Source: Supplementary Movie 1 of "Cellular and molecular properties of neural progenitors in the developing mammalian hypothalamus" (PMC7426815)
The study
The authors examine which progenitor cells are present in the developing mouse and human hypothalamus, using dye labelling, live imaging of brain slices, lineage tracing and single-cell RNA sequencing.

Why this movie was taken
It follows the behaviour of hypothalamic radial glial cells in mouse tissue. Slices (300 µm) of wild-type CD-1 mouse brain, embryonic day 12.5 according to the methods, were kept in culture. A GFP-expressing adenovirus was applied focally at the surface of the third ventricle to label cells sparsely; green therefore shows the shape of infected cells and is not a marker of cell type. Recording began about 24 h after infection on a laser scanning confocal microscope (10x objective, zoom 2), every 15–30 min. Each frame is a maximum intensity projection. There is a single panel; the clock is h:min, from 00:00 to 15:40, and zero is a point chosen by the authors. No scale bar is visible, and the position of the ventricle is not marked in the frames.

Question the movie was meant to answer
How do the labelled cells and their cell bodies behave over time, and do they divide?

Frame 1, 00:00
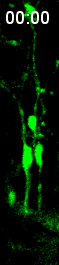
Radial glia, the neural stem cells of the embryonic hypothalamus, span the wall of the third ventricle: a short apical process anchors each one at the ventricular surface, and a long basal fibre runs toward the pia. In the cortex and other neuroepithelia, the nucleus travels along this axis with the cell cycle, moving away from the ventricle for S phase and returning in G2 to divide at the surface, while newborn neurons use the basal fibres as migration guides. The movie tests whether hypothalamic progenitors also move their cell bodies and divide. Because GFP only fills infected cells, identity must be judged from shape and behaviour.

At the start, two neighbouring cells have the elongated, bipolar form of radial glia in interphase. Their spindle-shaped somata sit away from a shared boundary, and each sends a thin process to it; one process widens there like an apical endfoot. That boundary is probably the ventricular surface, though it is unmarked. A thin fibre extends from the other pole of at least one of them. A third, more compact soma lies deeper, beside a long, beaded fibre; it could be another progenitor or a migrating daughter, and the projection leaves open which fibre belongs to whom. No labelled cell is visibly dividing.

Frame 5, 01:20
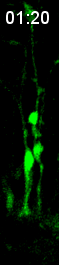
The three somata are beginning to behave differently along the radial axis, and none has divided. The most strongly labelled bipolar cell shifts its soma slightly but steadily toward the presumed ventricle. Its apical process thickens just ahead of the soma and its endfoot stays attached, as if cytoplasm were entering the process before the nucleus. This would fit the start of the G2 return to the surface, which in cortical radial glia is driven largely by dynein, but the displacement is still too small to assign a cycle phase.

The deeper soma first stretches toward the ventricle, then by 01:20 draws in that end and rounds up slightly farther from the surface, with a thicker strand behind it. Rear contraction during somal translocation could do this, in either a progenitor or a young neuron. Its alignment with the long basal fibre makes it plausible that the fibre is its own.

The third soma becomes irregular and fainter, its apical process bending beside its neighbour; the general dimming makes a real loss of volume uncertain.

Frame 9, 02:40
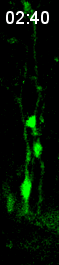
The strongly labelled cell now makes a clear, directed move toward the presumed ventricle, which strengthens the reading that it is a radial glial cell in interkinetic nuclear migration. Its soma barely advances until 02:00, then slides rapidly down the apical process, which had filled out ahead of it, and by 02:40 has more than halved its distance to the endfoot. Both processes persist: the apical one shortens, while the basal one lengthens behind the soma as a thin, slightly swollen strand. The cell is thus moving its body within a fixed outline, probably as dynein hauls the nucleus toward the apical centrosome, perhaps with actomyosin squeezing from behind. A G2 return is likely, but the soma is still spindle-shaped, not rounded for mitosis.

The neighbouring soma holds its position, arguing against tissue drift, and regains a compact spindle, so its earlier irregularity was not lasting shrinkage. The deeper soma becomes wedge-shaped and settles slightly back toward the ventricle; its earlier basal shift was not sustained migration.

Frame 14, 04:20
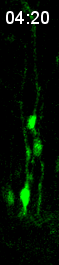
The strongly labelled radial glial cell pauses just short of the presumed ventricle. Its soma finishes the rapid slide by about 03:00, then barely advances through 04:20, so nuclear migration here is a burst followed by a halt. Its basal side broadens into a teardrop while the apical side tapers into a short process that still reaches the surface. The nucleus probably now fills the wider part. A late-G2 cell waiting to enter mitosis would look like this, but so would one stalled by neighbouring nuclei crowding the surface; it has neither rounded up fully nor divided.

The deeper soma stays at the same depth. It keeps a sideways corner until 03:40, then draws it in and becomes a compact oval, with the long basal fibre running smoothly into its basal pole. The departure of the migrating soma also uncovers a thin strand that leaves the deeper soma apically, skirts the middle soma and continues toward the ventricle, separate from the migrating cell's basal process and from the middle soma's own apical process. It is probably the deeper cell's apical process, which would make that cell bipolar and more like a radial glial cell than a detached young neuron, though overlap at the middle soma hides the link. The middle soma also holds its depth, so these cells are not moving in synchrony.

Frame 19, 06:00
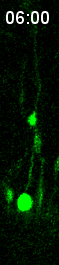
The strongly labelled radial glial cell is rounding up at the presumed ventricle, very probably entering mitosis. Its soma fills the short apical process by 05:00, broadens into a barrel by 05:20 and is nearly spherical at 06:00. This favours late G2 over crowding as the explanation for its pause, and supports this boundary as the ventricular surface. In other epithelia, mitotic rounding combines a stiffening actomyosin cortex with osmotic pressure to make space for the spindle. GFP does not show chromosomes, and no cleavage furrow is visible yet.

Its thick basal process thins beyond detection between 05:00 and 05:20, and a small swelling appears farther out along its former course by 05:40. Cortical radial glia keep the basal process through mitosis (PMC4309187), so thinning is likelier than full retraction. The strand still meeting the round cell is probably the deeper cell's apical process passing in front or behind: it can be followed back past the middle soma, whose own apical process runs separately to the surface. From 05:20 the deeper soma, the middle soma and nearby fibres shift basally together by about a third of a soma length, which looks like tissue movement. Rounding is confined to the one cell.

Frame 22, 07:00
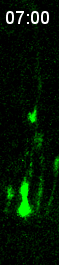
The radial glial cell very probably divides at the ventricular surface, which supports the earlier reading of mitotic entry. Its round soma lengthens along the radial axis by 06:20, is two-lobed with a waist by 06:40, and by 07:00 has nearly doubled in length, with a narrower waist between a slender basal lobe and a broader apical one. Most of the lengthening is basal. Anaphase elongation followed by an actomyosin ring closing between the daughters would produce this sequence. Saturated GFP hides the chromosomes and any membrane between the lobes, so separation is unproven; a single cell re-elongating is possible but explains the waist less well.

The stacking suggests a cleavage plane roughly parallel to the ventricle, unlike most apical divisions in mouse cortex, which set the daughters side by side (PMC4309187); daughters born that way could also have rearranged between frames. A faint, swollen strand reappears above the basal lobe along the mother's former basal course by 06:40, so that lobe may inherit her fibre. The clearer strand running along its flank is probably the deeper cell's apical process. Unequal lobes do not establish different fates. The deeper and middle somata drift only slightly basally.

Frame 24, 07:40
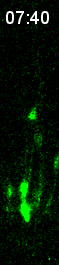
The radial glial cell is completing cytokinesis, making division at the ventricular side much more secure than re-elongation of a single cell. The broad waist becomes a thin strand by 07:20, set toward one edge, and by 07:40 only a weak link joins two distinct somata. Such narrowing fits a contractile ring closing down to an intercellular bridge. Alternatively, the strand is the basal daughter's own apical process passing its sister; GFP cannot separate these or show abscission.

The basal daughter keeps its position and forms a compact oval. Two faint strands lie above it: one follows the mother's former basal course and may be its inherited fibre, and the other is probably the deeper cell's apical process passing by. The apical daughter loses its broad base and sends a blunt, tapered end past the earlier boundary by 07:40. It may be rebuilding an apical process as its rounded cortex relaxes, or bulging into the ventricle. The middle soma's apical process still ends near the old boundary, so bulging needs to be considered seriously. The deeper and middle somata hold their depth, so the reshaping is local. Neither daughter's fate is readable yet.

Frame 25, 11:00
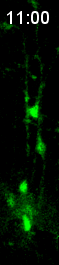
Two separate cells now lie where the dividing pair was, so division of this radial glial cell is secure if, as their alignment suggests, both are its daughters; more than three hours passed unseen. The bright strand between them is gone, though a diffuse signal in the widened gap could hide a thin link. The basal daughter barely changes depth as a compact oval. The apical daughter accounts for most of the separation, becoming a slender rod beyond the level where the middle soma's apical process still ends. That makes a ventricular surface farther out less likely; the cell may be protruding into the ventricle or leaving the tissue.

Focus or signal has improved, so the long fibres that are now clear are probably newly visible rather than newly grown. One follows the mother's former basal course and lines up with the basal daughter but fades before reaching it, so inheritance is plausible but unproven. The other side carries overlapping fibres: one strand reaches the middle soma from above, but two leave below it. One is that cell's apical process; the other matches the strand seen earlier from the deeper cell, which is now angular. The middle soma has moved apically by about half its length, against a slight basal shift of the deeper cell.

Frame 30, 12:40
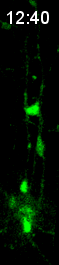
The deeper cell spreads its body across the radial axis while staying at nearly the same depth, a behaviour that sets it apart from the middle soma beside it. From 11:20 to 12:00 it holds a pointed extension basally along the fibre on the middle soma's side, while a weaker lobe reaches the other long fibre, the one in line with the basal daughter. By 12:20 that lobe has filled and the point has shortened, leaving a broad body bridging both fibres. Cytoplasm, and perhaps the nucleus, has probably shifted sideways into the lobe. Its probable basal and apical processes make a radial glial cell changing shape away from the ventricle the simpler reading; a bipolar young neuron testing a second guide fibre would look similar, and contact in a projection does not prove adhesion.

The middle soma stays spindle-shaped at the same depth, with two thin processes still running apically from below it. Both daughters largely hold position, the apical one becoming slightly shorter and thicker, with no return toward its sister. A faint fibre now appears beyond it, so that side may contain tissue, perhaps the opposite wall of the narrow ventricle.

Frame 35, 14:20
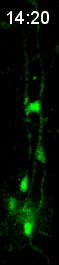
The deeper cell begins to undo its sideways move. It keeps its broad bridge until 13:40; at 14:00 the bulk is more compact against the middle soma's side and the lobe on the other fibre narrows and points apically, but at 14:20 a thick arm still reaches across, so the withdrawal is incomplete. Actomyosin contraction with nuclear repositioning could do this. It argues against a completed change of guide fibre, and fits a cell sampling its surroundings or a radial glial cell reshaping in place. A short side branch just apical to it becomes clearer from 13:20, but its owner is unclear.

The middle soma slides toward the ventricle, mostly between 13:00 and 14:00, by roughly half its length while its processes persist and the deeper cell does not follow. This is consistent with interkinetic migration, at about a quarter of the speed of the earlier pre-mitotic burst.

From 13:20 the basal daughter stretches basally into an elongated form, as if resuming a radial shape. The apical daughter edges slightly farther from it, and the fibre beyond now appears continuous with its far pole. It could be the daughter's own process or an overlapping fibre; if its own, the cell is extending on the far side rather than simply floating free.

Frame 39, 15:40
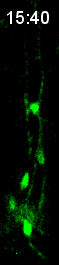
The basal daughter begins moving away from its sister. Its soma holds its depth until 15:00, then shifts about a quarter of its length basally by 15:40. A tapered end leads and a short tail trails, favouring translocation over stretching alone. About eight hours after division, this could be the outward nuclear movement of a G1 progenitor or a young neuron setting off; GFP cannot distinguish them.

Two fibres near this daughter can now be told apart. The one on the mother's former course fades just short of its leading tip, which points toward it, so inheritance remains plausible. In cortex, the daughter that keeps the basal process moves its nucleus basally sooner than its sister (PMC4309187), which fits the order here without proving it. The other fibre bypasses this daughter, comes from beneath the middle soma and ends in the diffuse zone at the level of the ventricular surface. It is probably the deeper cell's apical process, although a link to the apical daughter cannot be excluded there. The apical daughter stays beyond that level and its far process persists.

The deeper cell finishes gathering at 14:40 and stays compact on the middle soma's side, its sideways link thin and intermittent, while the middle soma nearly stops. No second division is visible by the movie's end.

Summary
Hypothalamic radial glia span the ventricular wall and move their cell bodies within that elongated form, dividing near the apical surface. At 00:00 the most strongly labelled cell is bipolar, with its soma away from the presumed ventricle. It shifts slightly until 02:00, slides down its apical process by about 03:00, and pauses until after 04:20. Dynein probably pulls the nucleus, as in cortex (PMC10022797), though nuclei and motors are unlabelled. The cell rounds by 06:00, elongates from 06:20, narrows at a waist by 06:40–07:00, and is two bodies joined by a weak link at 07:40. By 11:00, after an unrecorded gap, the daughters are separate. The apical daughter lies beyond the presumed surface and stays there, while the basal daughter stretches from 13:20 and shifts basally between 15:00 and 15:40. The middle cell keeps its bipolar shape and slides apically, slowly, mainly between 13:00 and 14:00. The deeper cell, probably also bipolar, reshapes sideways at 12:20–14:20 and gathers itself by 14:40. Apart from a small shared basal shift after 05:20, which is probably tissue movement, these neighbours do not move in step.

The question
The movie answers this partly. One cell with radial glial shape clearly moves its soma toward the presumed ventricle (00:00 to 04:20), rounds up (06:00) and divides (07:00 to 07:40, separate by 11:00). This matches interkinetic nuclear migration followed by apical mitosis. The basal daughter's late outward shift (15:00 to 15:40) would fit the return phase, but could also be a neuron leaving. The other two followed cells do not visibly divide. One division cannot show how common this behaviour is, although a cell in the companion Supplementary Movie 2 also descends, rounds at 05:00 and leaves two daughters. Those first appear side by side and only later stack, so the stacking here does not fix the cleavage plane. With whole-cell GFP and an unmarked ventricle, the movie also cannot establish cell-cycle phase, the exact mitotic site or daughter fates.

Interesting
The apical daughter settles beyond the presumed ventricular boundary, and a process seems to continue from its far pole (12:40 to 15:40). The middle cell's apical process ends at nearly the same level throughout, so the surface probably has not been misplaced; the daughter may have protruded into the narrow ventricle or reached the opposite wall. Confidence is high for the position, low for the cause. Labelling ZO-1 and recording full z-stacks would locate the surface.

The daughters differ in position, movement and possibly fibre inheritance. A fibre on the mother's former basal course fades just short of the basal daughter, the one that later moves basally; the fibre that bypasses it is probably the deeper cell's apical process. In cortex, the daughter inheriting the basal process moves basally first (PMC4309187). Confidence is moderate that there are two fibres, low for inheritance. Sparse membrane labelling, then staining the same daughters for SOX2, ASCL1 and HuC/D, would test it.

The deeper cell bridges two long fibres, then mostly returns to one side. Its probable apical and basal processes suggest a radial glial cell changing shape, though a bipolar young neuron sampling guides is possible. The reshaping is clear; contact and identity are not. Two-colour membrane imaging with a nuclear label, followed by fate staining, could resolve it, and blocking adhesion would test whether contact matters.

